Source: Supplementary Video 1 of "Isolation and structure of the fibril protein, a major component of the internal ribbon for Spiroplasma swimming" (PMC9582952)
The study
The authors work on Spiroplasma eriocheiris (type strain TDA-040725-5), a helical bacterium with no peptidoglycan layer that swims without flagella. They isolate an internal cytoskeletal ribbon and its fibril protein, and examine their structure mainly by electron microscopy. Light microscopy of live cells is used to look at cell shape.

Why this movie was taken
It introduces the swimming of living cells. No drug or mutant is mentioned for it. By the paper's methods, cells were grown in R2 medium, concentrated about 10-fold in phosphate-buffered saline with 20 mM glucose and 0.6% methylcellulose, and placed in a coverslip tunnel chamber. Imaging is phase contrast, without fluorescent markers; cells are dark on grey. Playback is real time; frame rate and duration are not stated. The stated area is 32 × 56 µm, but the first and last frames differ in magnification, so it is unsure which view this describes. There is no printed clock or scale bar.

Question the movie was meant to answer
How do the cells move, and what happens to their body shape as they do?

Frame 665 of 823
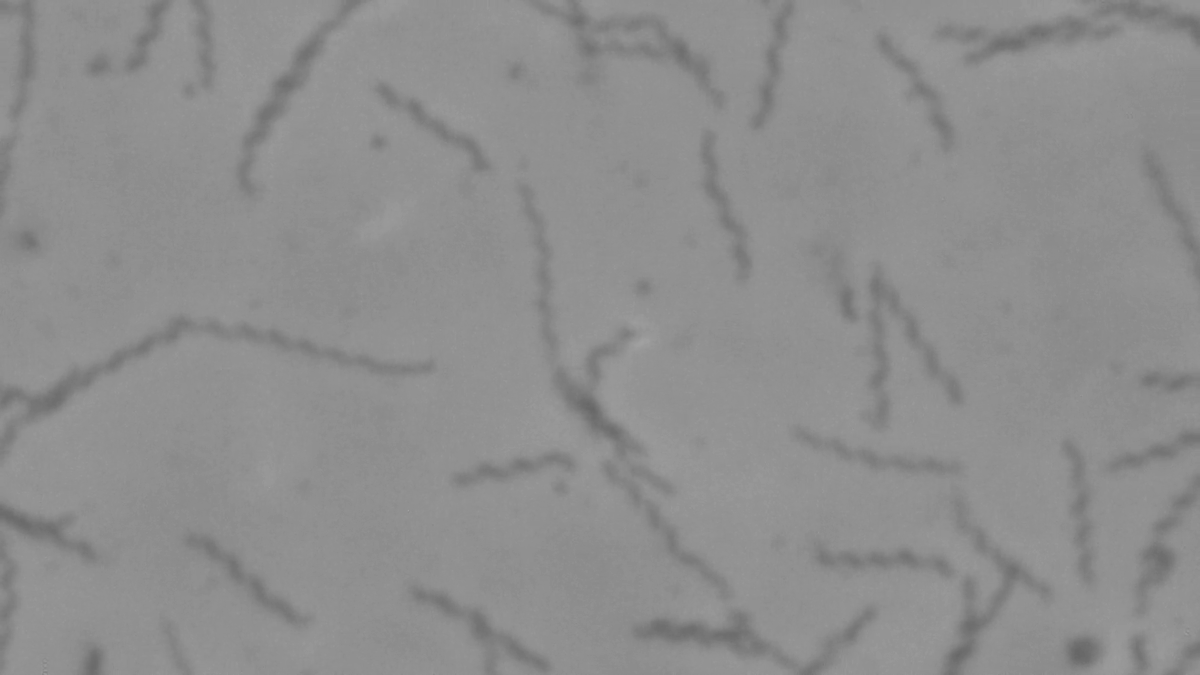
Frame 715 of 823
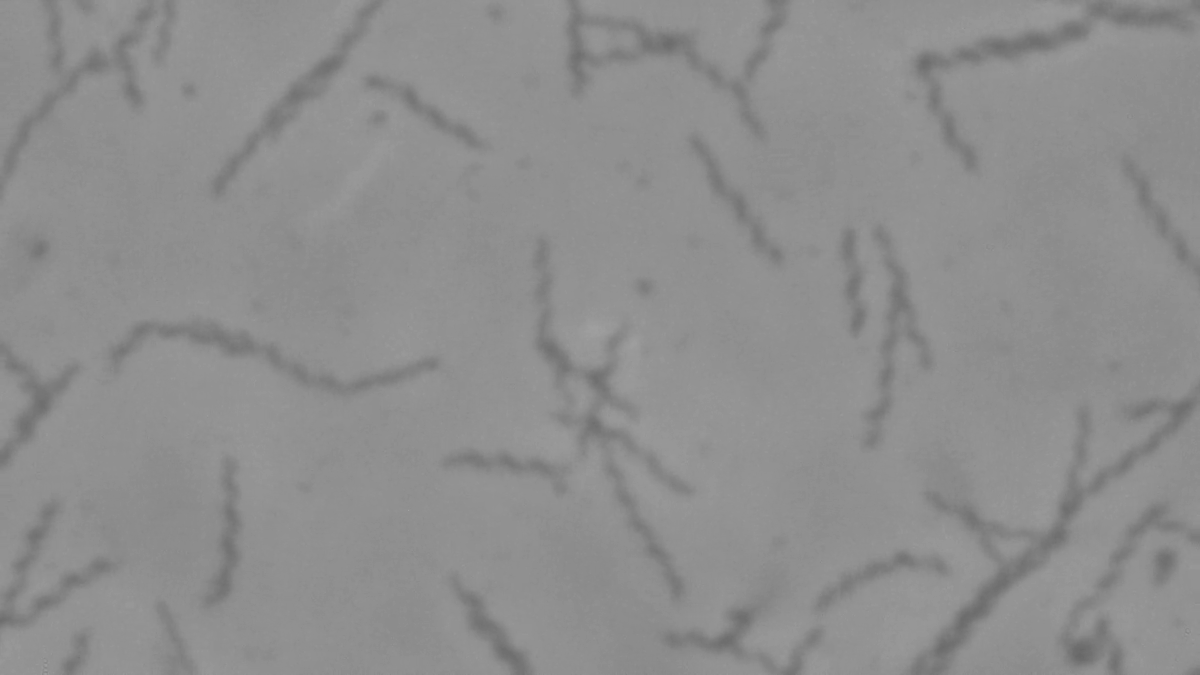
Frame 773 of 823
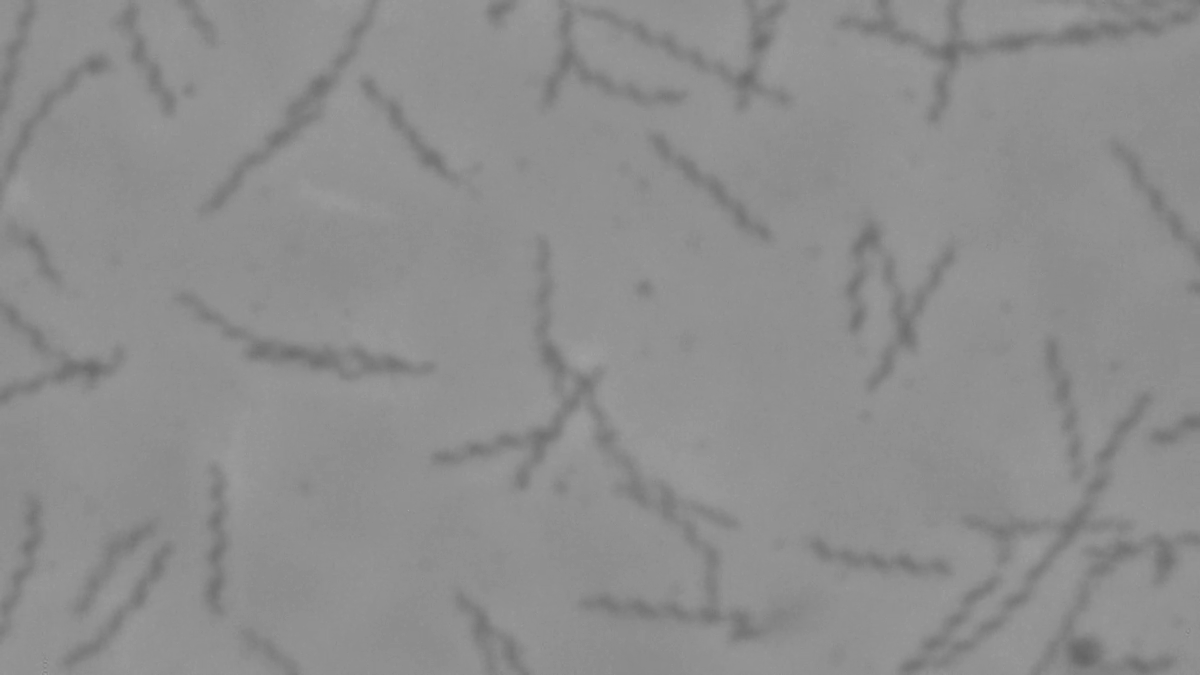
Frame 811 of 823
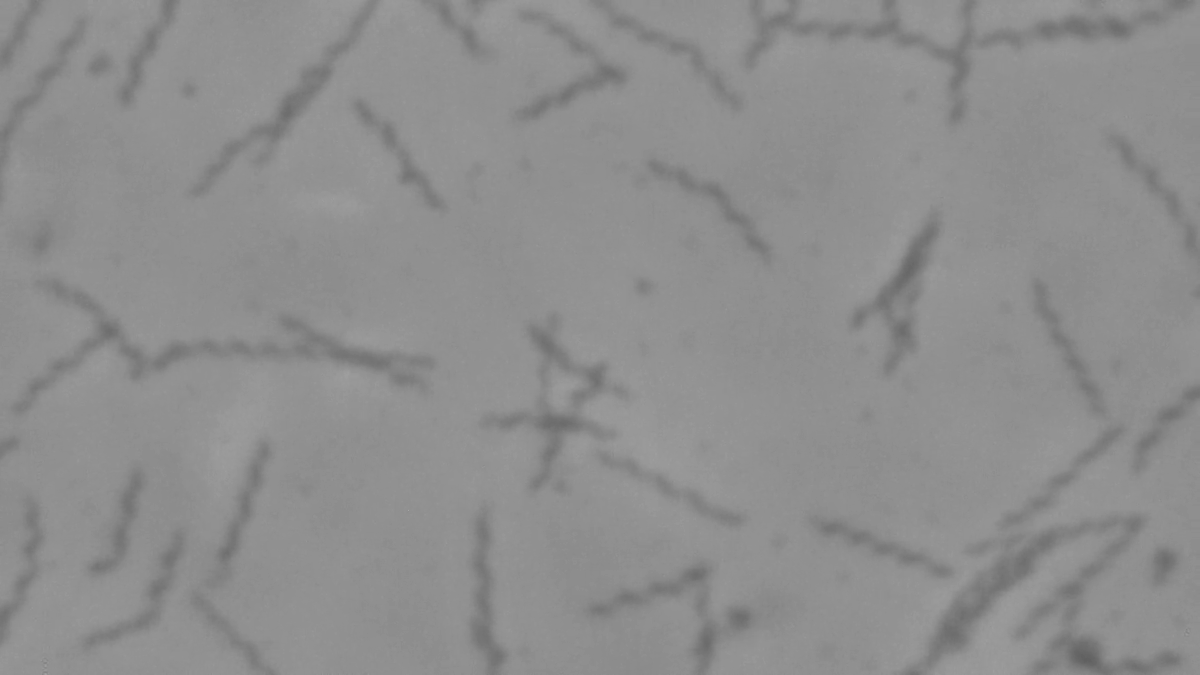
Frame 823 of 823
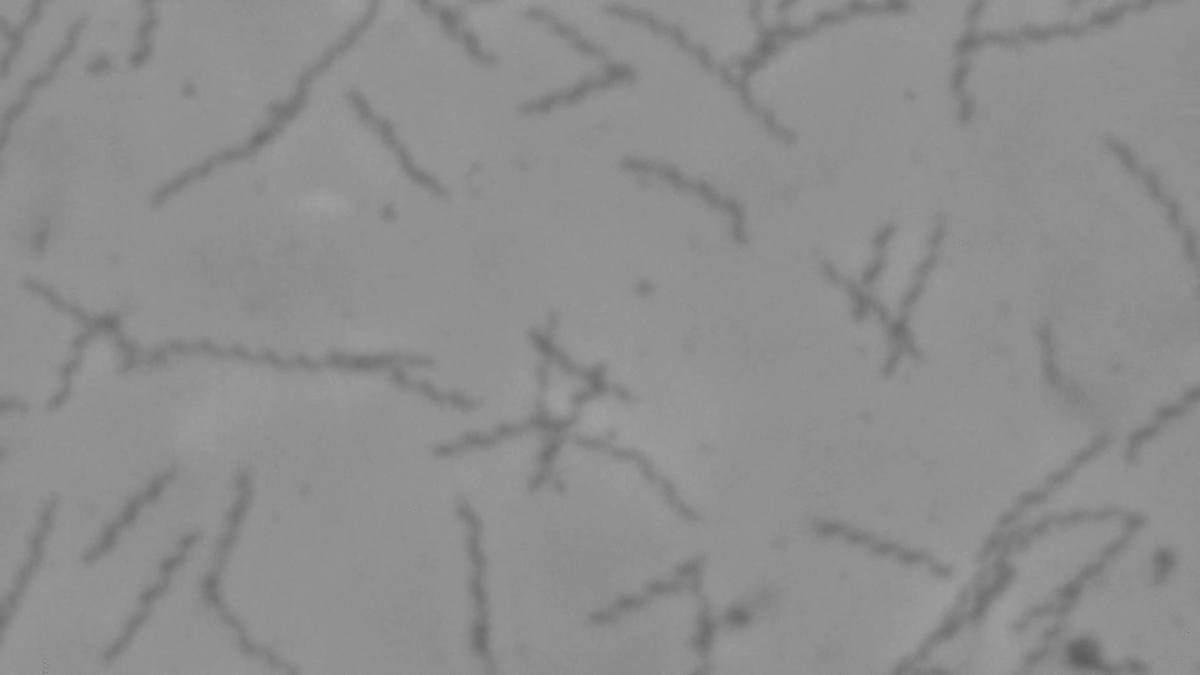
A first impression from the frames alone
A twist boundary stalls inside the body, then resumes. Opposite slants meet about a third from the upper tip from 803 to 815 with little travel. From 817 the boundary runs toward the lower tip as the bend sharpens and the cell advances the other way. Completed strokes elsewhere cross the body in a similar or shorter time than this pause. A boundary that can stop midway suggests local pinning or a motor that must push it along, rather than a switch that always runs to completion once begun (inference).

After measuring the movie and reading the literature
A bacterium's coil switch stops halfway, then retreats
In one swimming corkscrew-shaped bacterium, the boundary between oppositely slanted coils entered from one end, stopped near the middle for about 0.4 seconds and went back the way it came, an abandoned switch seen in 3 events from 2 of 52 tracked cell paths.

Spiroplasma swims by sending a kink, the boundary between left- and right-handed coils, along its body. The tests that would settle this finding, a focus stack and changed energy supply or MreB inhibition, cannot be run on this movie. What follows is therefore about what is seen, not its cause.

The source paper describes kinks as propagating, and Fig. 1A shows one doing so. The first reader saw a stall, then a resumption. The stall is there, but two details change. The isolated cell is uniform at frame 799. The opposite slant comes in from the lower tip, and from 803 to 815 the boundary stays at 73-78 px of a body about 157 px long, with a sharp bend at the same place. That is mid-body, not a third from the upper tip. From 817 the boundary moves back to the lower tip, and by 823 the starting slant is restored. The switch is abandoned, not resumed.

How often? Under one strict rule, a mid-body boundary held for three decoded frames and then a return to the starting slant, I find 3 events in 2 of 52 tracks, against 46 completed switches. The three events survive a change of threshold. Two are in this cell. In the earlier one the bend is not at the boundary for the first two frames. The third, in track 159, can be seen by eye, but its tip is close to another cell. So this is uncommon, and the best case is a single event. One completed switch in the wider survey dwelt longer, nearer an end.

Simple artefacts are unlikely here. There is no refocus in the interval, both halves are equally sharp from 805, and the nearest neighbour is over a micrometre away. During the stall the kink drifts across the field while a speck stays put, so it is not held at one point on the glass. Tilt remains possible: slant sign depends on focus, and the entry frames are blurred.

The reader's inference splits. That a switch can fail to complete is supported for these events. Local pinning is untested, and I found no common stopping site.

The nearest paper read, Liu 2017, already states that the switch sometimes travels in the opposite direction; Sasajima and Miyata 2021 agree. What is left as new is a single kink stopping mid-body and retracting. Nakane 2020 was unavailable and Shaevitz 2005 was not read, and either may show it. I call it a new case of a known kind.

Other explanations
1. Tilt through the focal plane (about 15%). FOR: slant sign depends on focus; the positive fraction falls from 0.86 to 0.43 around the refocus near 645, and the lower end is blurred at 801-803. AGAINST: no global refocus at 781-823; halves equally sharp from 805; a bend sits at the boundary in 10 of 10 decoded frames. The decisive test, a focus stack, cannot be run on this movie.
2. Second kink from the lower tip meeting the first (about 5%). FOR: index positive near that tip in 817. AGAINST: negative again at 819-821, bend moves out continuously.
3. Touching second cell (<3%). AGAINST: clearance at least 68 px at 805-823. A cell directly above or below is not excluded.
4. Surface contact as the cause of a real stall (about 10%, overlaps the main reading). AGAINST: centroid, kink and tips move during the stall. Sliding or intermittent contact is not excluded.

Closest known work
NEAREST: PMC5289999 (Liu 2017, same species; passages read): Fig. 4B marks kink positions during a swimming reversal, and 'This switch sometimes travels to the opposite direction and causes reversal movements'. Same: kink travel can reverse. Left as new: one kink stopping mid-body and going back to its own tip, which the text does not describe; Fig. 4B itself could not be viewed and might show it.
PMC8432965 (Sasajima & Miyata 2021; section read): 'Sometimes cells reverse the direction of kink traveling'; kinks drawn along the whole cell length. No stall or incomplete switch in what was read.
PMC6244147 (S. citri 2018): kinks at 12 um/s, occasional opposite kinks; cells rest after a kink has crossed the body, not during.
PMC9663586: irregular kink initiation in engineered Mycoplasma. PMC7609405, PMC9710875, PMC13310574: kink or helicity switching, no mid-body stall in passages read.
NOT READ: Nakane 2020 (PMC7099143, not in the collection) and Shaevitz 2005 (not tried). Either may report it.

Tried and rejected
Structure-tensor slant index: unreadable, axis fit failed before 765. A fixed stopping site: the 3 events sit at 0.33-0.55, but that window was imposed at 0.3-0.7 and other dwells sit at 0.2-0.8, so not supported. This cell's 639-643 boundary (0.39-0.40) is not counted because it runs into the refocus. Track 108 at 559-583 is a terminal bend, not counted. The first list of 39 'reverts' was mostly single-frame noise or end effects and is not a rate; the strict rule keeps 3. Not run or not possible: focus stack, low glucose, MreB inhibitor.

